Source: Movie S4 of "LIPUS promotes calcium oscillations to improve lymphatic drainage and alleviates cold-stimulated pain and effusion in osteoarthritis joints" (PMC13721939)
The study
The authors test how cold and low-intensity pulsed ultrasound (LIPUS) affect joint lymphatic drainage in a mouse osteoarthritis model, and calcium and nitric oxide in cultured lymphatic endothelial cells. They also test the role of the ion channel TRPV4.

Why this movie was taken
It is the saline (vehicle) control for a companion movie of cells pretreated with the TRPV4 inhibitor HC-067047; the paper describes both groups as LIPUS-treated. The cells are the mouse line SVEC4-10, loaded with the calcium dye Fluo-4 AM (green, brighter when calcium rises) and filmed live on an inverted fluorescence microscope. Single panel; the printed clock runs from 00:00 to 20:00, read as minutes and seconds. Two white circles mark positions in the field; their meaning is not stated. The temperature (probably 33 °C), LIPUS start time and frame interval are not stated for this movie. No scale bar is visible.

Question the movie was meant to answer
Does the calcium signal of individual cells change during the recording, and if so in which cells, when and how often?

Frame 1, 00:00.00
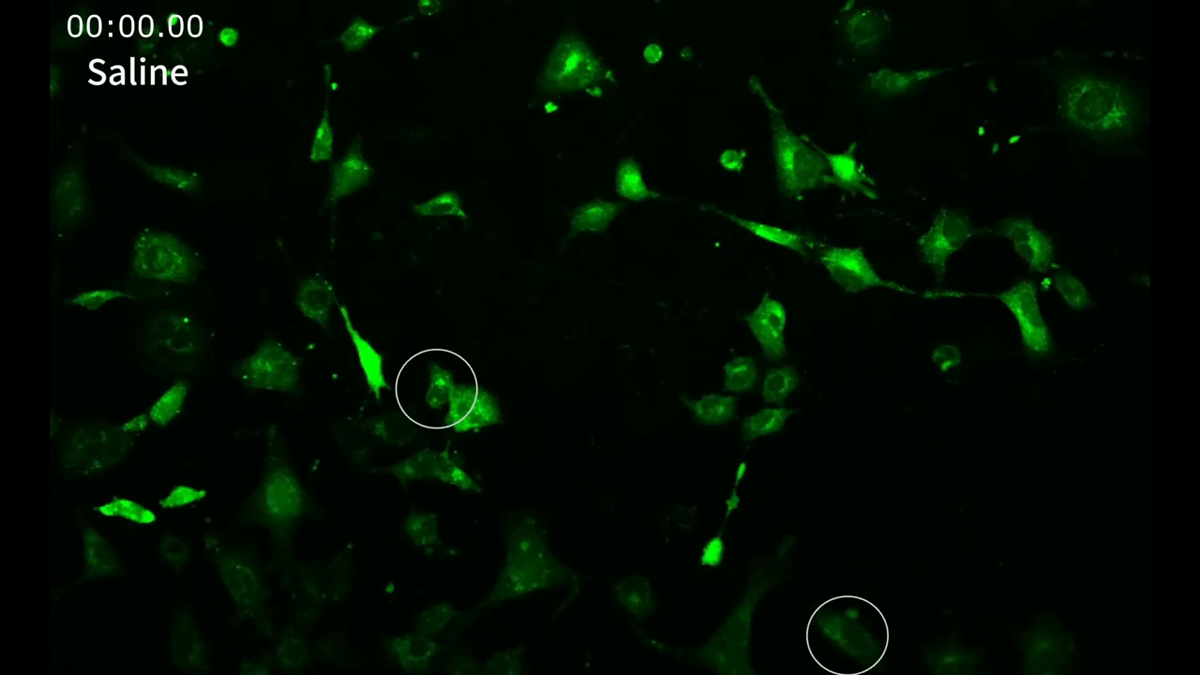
These are SVEC4-10 mouse endothelial cells, used here as a model of lymphatic endothelium. In such cells, cytosolic calcium is normally kept low by pumps that export it or return it to the endoplasmic reticulum. Opening TRPV4, a calcium-permeable channel sensitive to warmth and mechanical stimuli, lets calcium in, and store release can amplify the rise. In endothelium generally, calcium-calmodulin activates eNOS, and the resulting nitric oxide relaxes neighbouring muscle, which links this signal to lymphatic pumping. With saline instead of HC-067047, TRPV4 should remain available, so this control asks whether LIPUS-treated cells produce calcium transients when the channel is not blocked.

At the start, the cells are sparse rather than a closed monolayer: some are spindle-shaped or spread, several touch, and a few are joined by long thin processes. Many show a dimmer nucleus surrounded by brighter, granular perinuclear signal, probably thicker cytoplasm plus some dye trapped in organelles. Fluo-4 brightness differs widely between cells, but it is not ratiometric, so loading and thickness could explain this as well as resting calcium. The small, rounded bright bodies are probably detached or dying cells and fragments. Both circled sites contain cells of modest brightness, leaving room for a rise, but one frame cannot show whether any cell is signalling.

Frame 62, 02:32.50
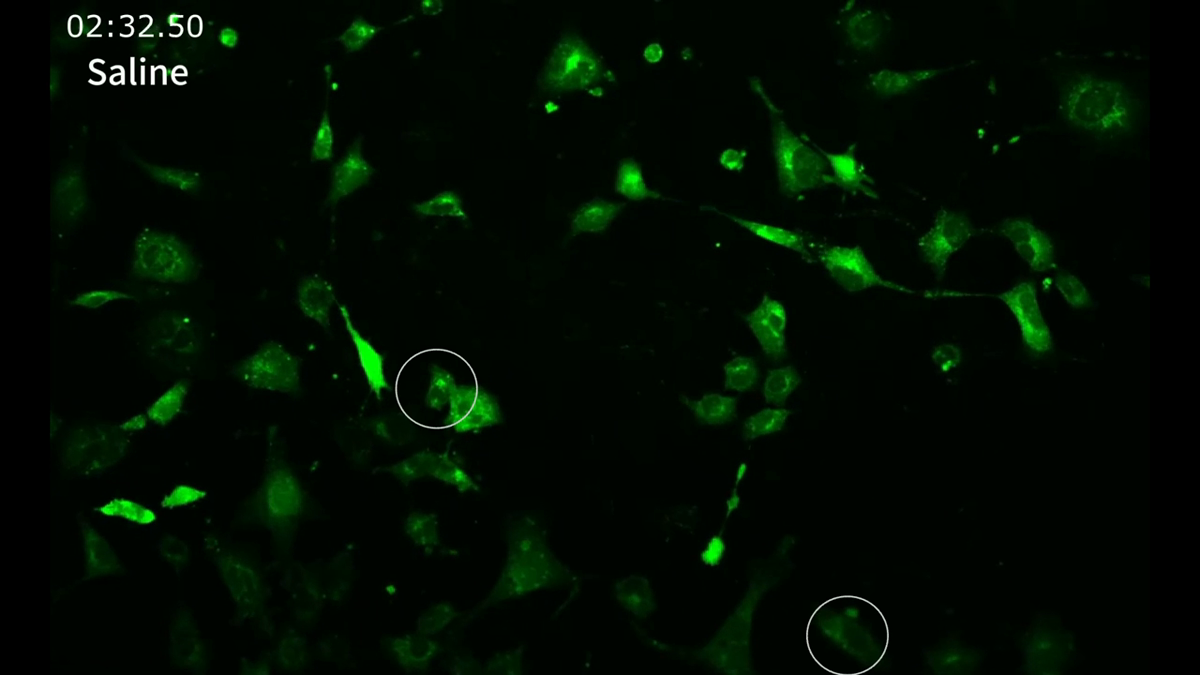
The cells hold a steady resting calcium level over these two and a half minutes. Neither circled site shows a clear Fluo-4 rise, and neither do the touching cells or those joined by thin processes, so no wave is seen passing between neighbours. Calcium entry and store leak are probably balanced by removal through plasma membrane and endoplasmic reticulum pumps. Any slight dimming is as likely to be dye bleaching as falling calcium.

The brightest spindle-shaped cells stay bright and the faint spread cells stay faint. This makes it unlikely that the initial differences were transients caught midway, and favours stable differences in dye loading, thickness or resting calcium. Cell shapes and contacts also persist.

Available TRPV4 is therefore not producing an obvious, sustained rise across the culture. Since the LIPUS start is not stated, this could be a pre-stimulus baseline or a delayed response, and a spike lasting only seconds could have been missed.

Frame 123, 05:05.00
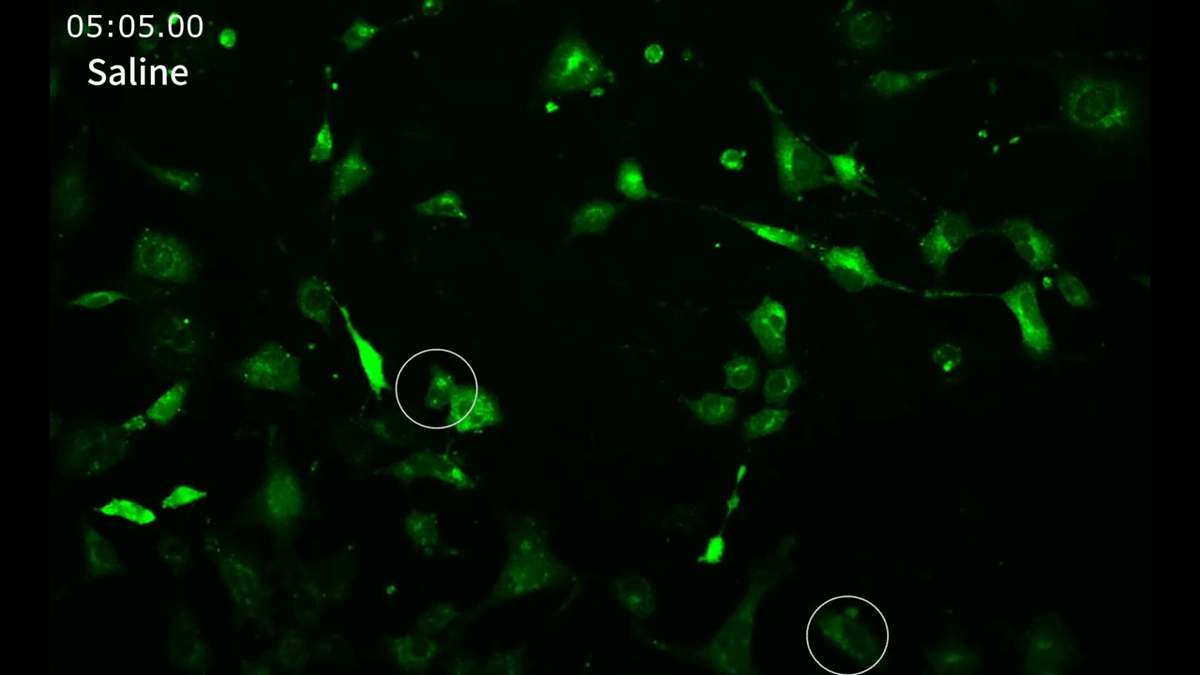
The culture stays at resting calcium through five minutes, with no cell showing a clear Fluo-4 rise at either circled site or elsewhere. The cells linked by long processes only drift slowly, so there is still no sign of a signal passing between them.

The main trend is gradual and uneven. The large triangular cell, the compact bright cell beside it and the large spread cell near the upper right corner have lost roughly 15 to 25% of their signal since the start, while the touching cells at the upper circle hold theirs and a spread cell along the lower edge brightens slightly. Dye bleaching or export should dim all cells, so a slow change of focus or illumination across the field probably adds to it. A small fall in calcium in the dimming cells cannot be excluded, but a recovering transient would normally follow a visible rise, and none was seen.

Cell outlines and contacts are largely kept, arguing against widespread contraction or calcium overload. Leaving TRPV4 unblocked is evidently not enough for obvious sustained signalling so far; the stimulus may not have begun, or may still be too weak. Brief spikes remain possible.

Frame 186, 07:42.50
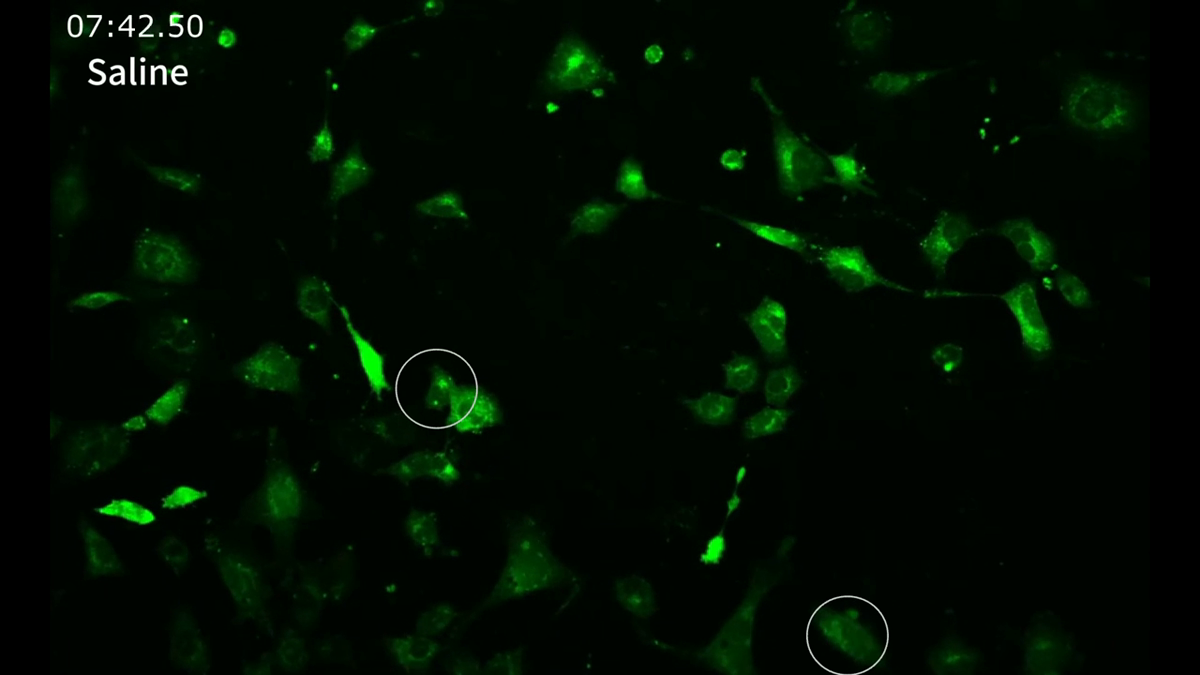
The cell in the lower circle starts a cytosolic calcium transient, the first clear one in the culture. Fluo-4 creeps up from about 07:00, then climbs steeply between 07:30 and 07:42, nearly doubling over the nuclear area compared with five minutes, so that the dark centre fills in. Its outline is unchanged, so calcium spreading through cytosol and nucleus explains this better than thickening, and nearby lower-edge cells do not rise with it, which argues against focus or illumination. A slow creep followed by a steep rise would fit calcium-induced store release once a threshold is reached; entry through unblocked TRPV4 could supply the creep, but this is a guess. No signal passes along the linked cells.

The clearest change in shape is in the elongated cell just below the upper circled pair. It pulls in the end nearest that pair, becoming more compact with its bright spot drawn inward. This is probably local actomyosin contraction with loss of adhesion, as in ordinary endothelial remodelling. The bright spot was there before and moves with the retracting edge, so thicker cytoplasm or trapped dye explains it better than a local calcium rise. Its neighbours keep their shape, so this is not a culture-wide contractile response.

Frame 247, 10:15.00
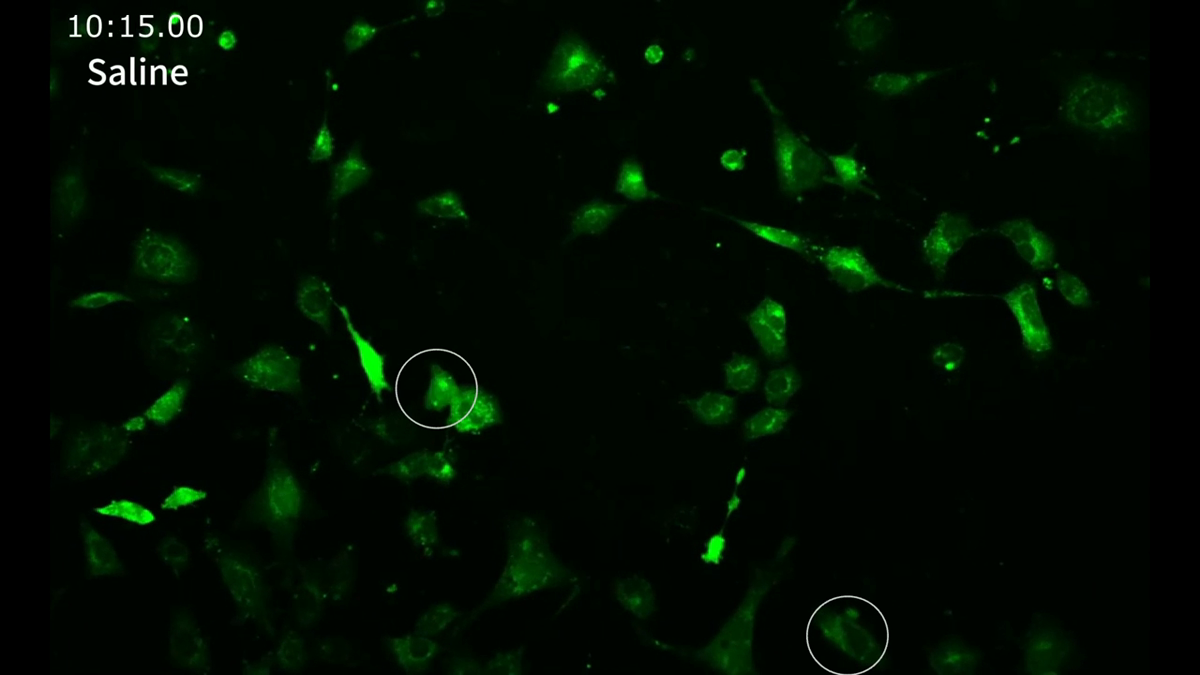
A second cell now raises its cytosolic calcium: the smaller cell in the upper circle keeps its dim, granular resting look through 10:10, then within one image interval of about ten seconds Fluo-4 brightens by roughly half across its whole body, blurring the contrast between nucleus and cytoplasm. Its outline barely changes, so calcium entering the cytosol and diffusing into the nucleus explains this better than thickening. Unlike the lower-circled cell, it shows no slow creep beforehand. Entry through unblocked TRPV4, perhaps amplified by store release, could supply the rise, but a spontaneous store-driven spike would look the same.

The touching cell does not brighten with it, so there is no sign of spread across the contact, and the rest of the culture stays at rest.

The cell in the lower circle has completed its transient. It stayed high until about 08:10, fell most of the way by 08:30 and was back at rest, with its dark nuclear area restored, by about 09:10, probably through calcium removal into the endoplasmic reticulum and out of the cell. The two cells fire minutes apart, so the signalling so far is cell-autonomous, not a synchronized culture-wide response.

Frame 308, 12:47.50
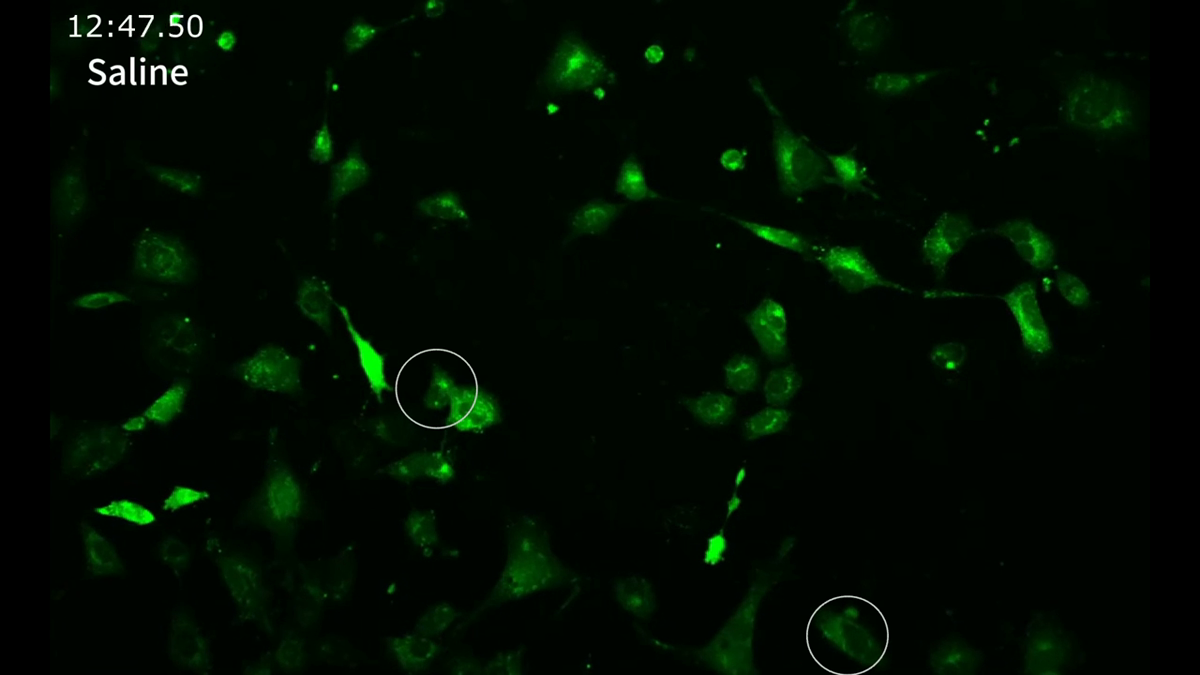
The smaller cell in the upper circle completes a single calcium transient. Fluo-4 climbs again to about twice its resting level between 10:25 and 10:42, filling the whole cell, then falls steeply, with most of the rise gone by 10:55 and the cell near rest by about 11:15. From 11:30 it again shows a dark nuclear area and bright granules, and it stays at rest to 12:47. The whole event lasts about a minute.

The fast fall probably reflects calcium pumped back into the endoplasmic reticulum and out across the plasma membrane once the source closes. This recovery argues against membrane damage or calcium overload, and it is far too quick for bleaching. Brief TRPV4 opening or a self-limiting store release would both fit. The touching neighbour stays level throughout, so the signal is not visibly passed on.

The cell in the lower circle then fires a second transient. It rises from about 11:07, peaks near 11:27 to 11:35 at the same height as its first, loses over half of the rise by 11:50 and is close to rest by 12:47. It repeats about three and three-quarter minutes after its first rise, which makes this cell a slow oscillator, out of step with the upper cell. Elsewhere the cells stay at rest.

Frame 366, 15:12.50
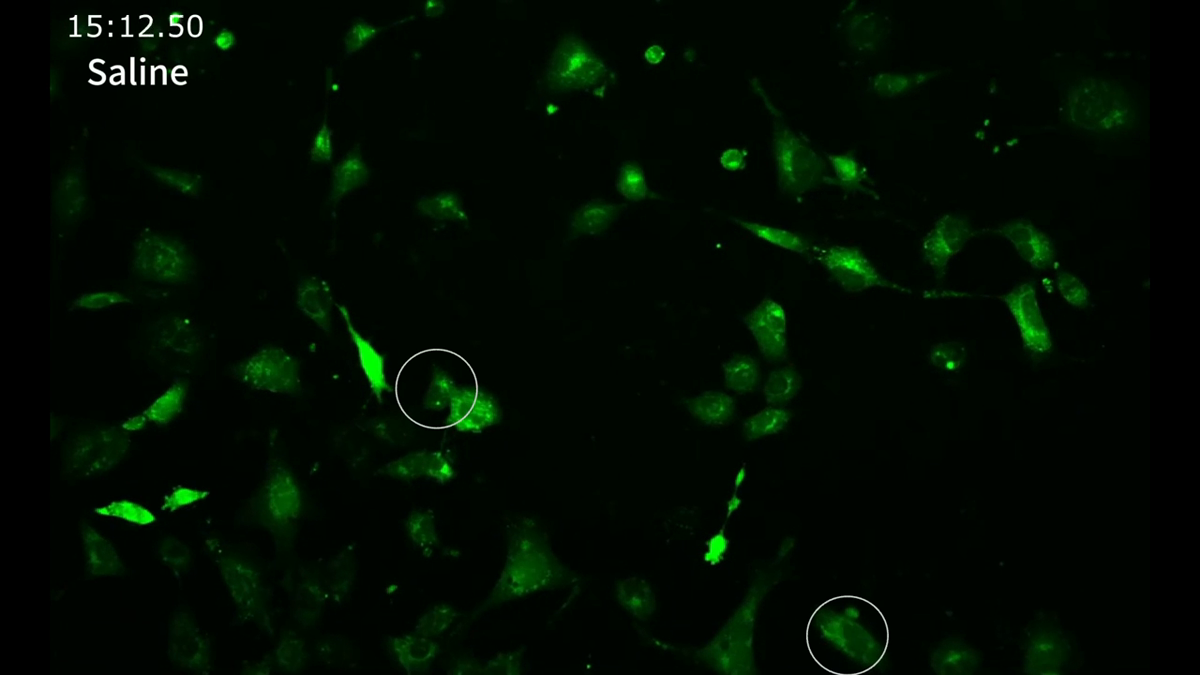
The cell in the lower circle fires its third and so far largest calcium transient, and is already recovering by 15:12. It keeps a dark nuclear area until about 14:10, creeps up from 14:17, then rises steeply after 14:40 to a peak between 14:50 and 15:10, when Fluo-4 over the nucleus is more than twice its resting level. Its outline is nearly unchanged, and the neighbouring lower-edge cells only drift slowly brighter without a pulse, so this is calcium in one cell rather than focus. Part of the greater height may come from that slow drift.

The spacing from the second transient, about three and a half minutes, resembles the first interval, so the cell oscillates. In other endothelial cells, TRPV4 entry can start such oscillations, which store release through IP3 receptors produces and store-operated entry sustains by refilling (PMC8358861). The slow creep before each steep rise would suit gradual entry or refilling up to a release threshold, but this movie cannot identify the channel.

The smaller cell in the upper circle stays at rest, so its transient has not recurred and the two circled cells signal out of step. The linked spindle cells and the small cluster also show no transient, only slow dimming. Activity remains confined to individual cells.

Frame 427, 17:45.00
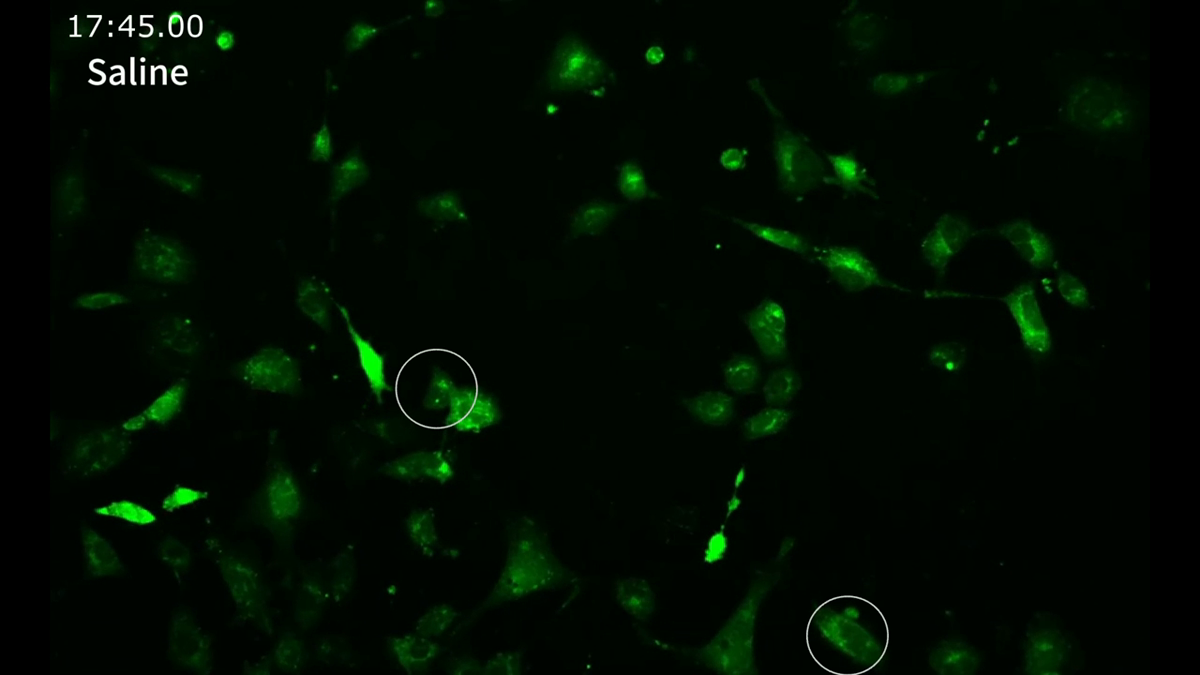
The lower-circled cell clears its third calcium rise and then fires a fourth. By 15:37 its dark nuclear area is back; from about 16:15 Fluo-4 creeps up again, climbs steeply at 17:10, peaks between 17:22 and 17:40 at nearly twice its trough, and is falling by 17:45. This rise follows the third by only about two and a half minutes, compared with roughly three and a half to four before, and starts from a higher base. Faster refilling of stores or stronger entry could shorten the interval, but one interval is little evidence, and the lower-edge cells have drifted brighter anyway.

A distant cell shows a smaller event: the compact bright cell beside the large triangular one brightens by about a quarter across its body and short processes within one image interval at 17:10, and begins to fade by 17:50. The triangular cell touching it does not change, so this is probably a weak transient in that cell. Its start coincides with the lower cell's upstroke, but the cells between them stay quiet, so no wave links them and chance is likely.

The smaller cell in the upper circle shows no second transient more than six minutes after its first, and its touching neighbour is also quiet. With TRPV4 unblocked, a few cells signal, one of them repeatedly, while the great majority stay at rest.

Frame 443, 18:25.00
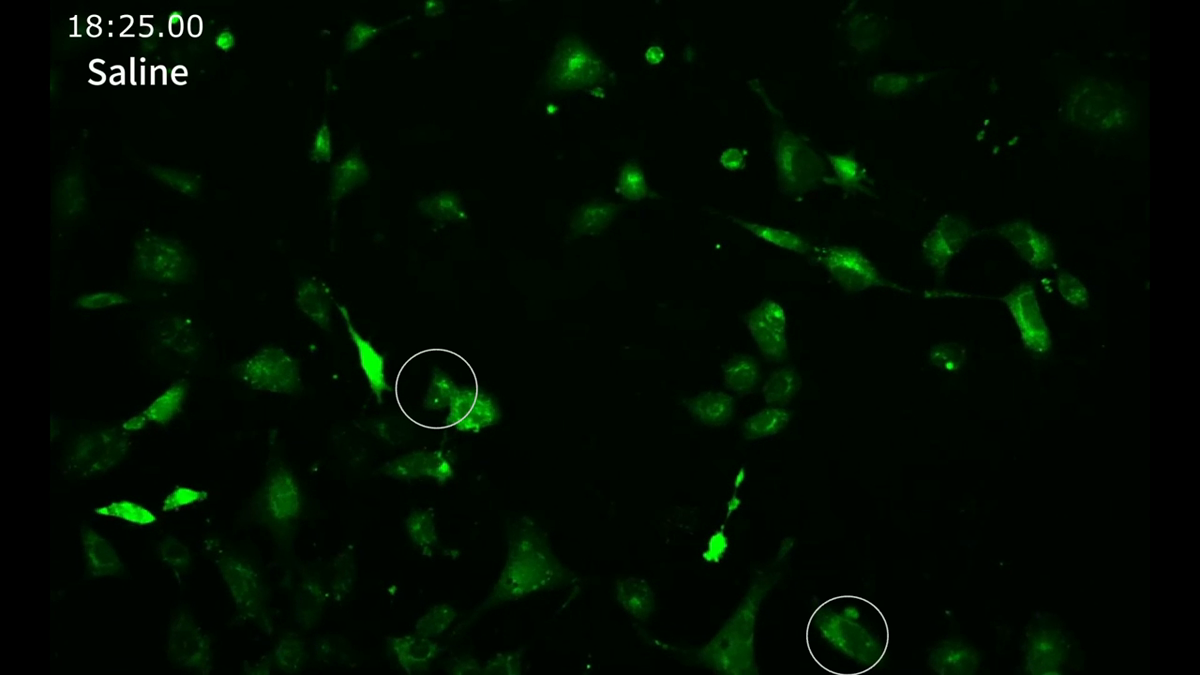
The lower-circled cell continues to recover from its fourth calcium transient, and no cell starts a new one over these 40 seconds. Its Fluo-4 falls by about a tenth and the dark nuclear area becomes clearer, but the signal remains above the level before this rise, so calcium removal is not finished or the slow brightening along the lower edge is adding to it. The compact bright cell beside the triangular one also fades slowly after its small rise at 17:10.

The smaller cell in the upper circle stays dim and granular, now silent for more than seven minutes since its single event, and its touching neighbour is unchanged. The cells joined by thin processes also hold their signal and contacts.

The picture refreshes only about every ten seconds, so this stretch contains about four new images. A transient like that of the upper cell, lasting about a minute, would have shown, while a spike of a few seconds would not. Pumps are probably returning calcium to the stores and out of the cells that have fired, and having TRPV4 unblocked still does not impose a shared rhythm on the culture.

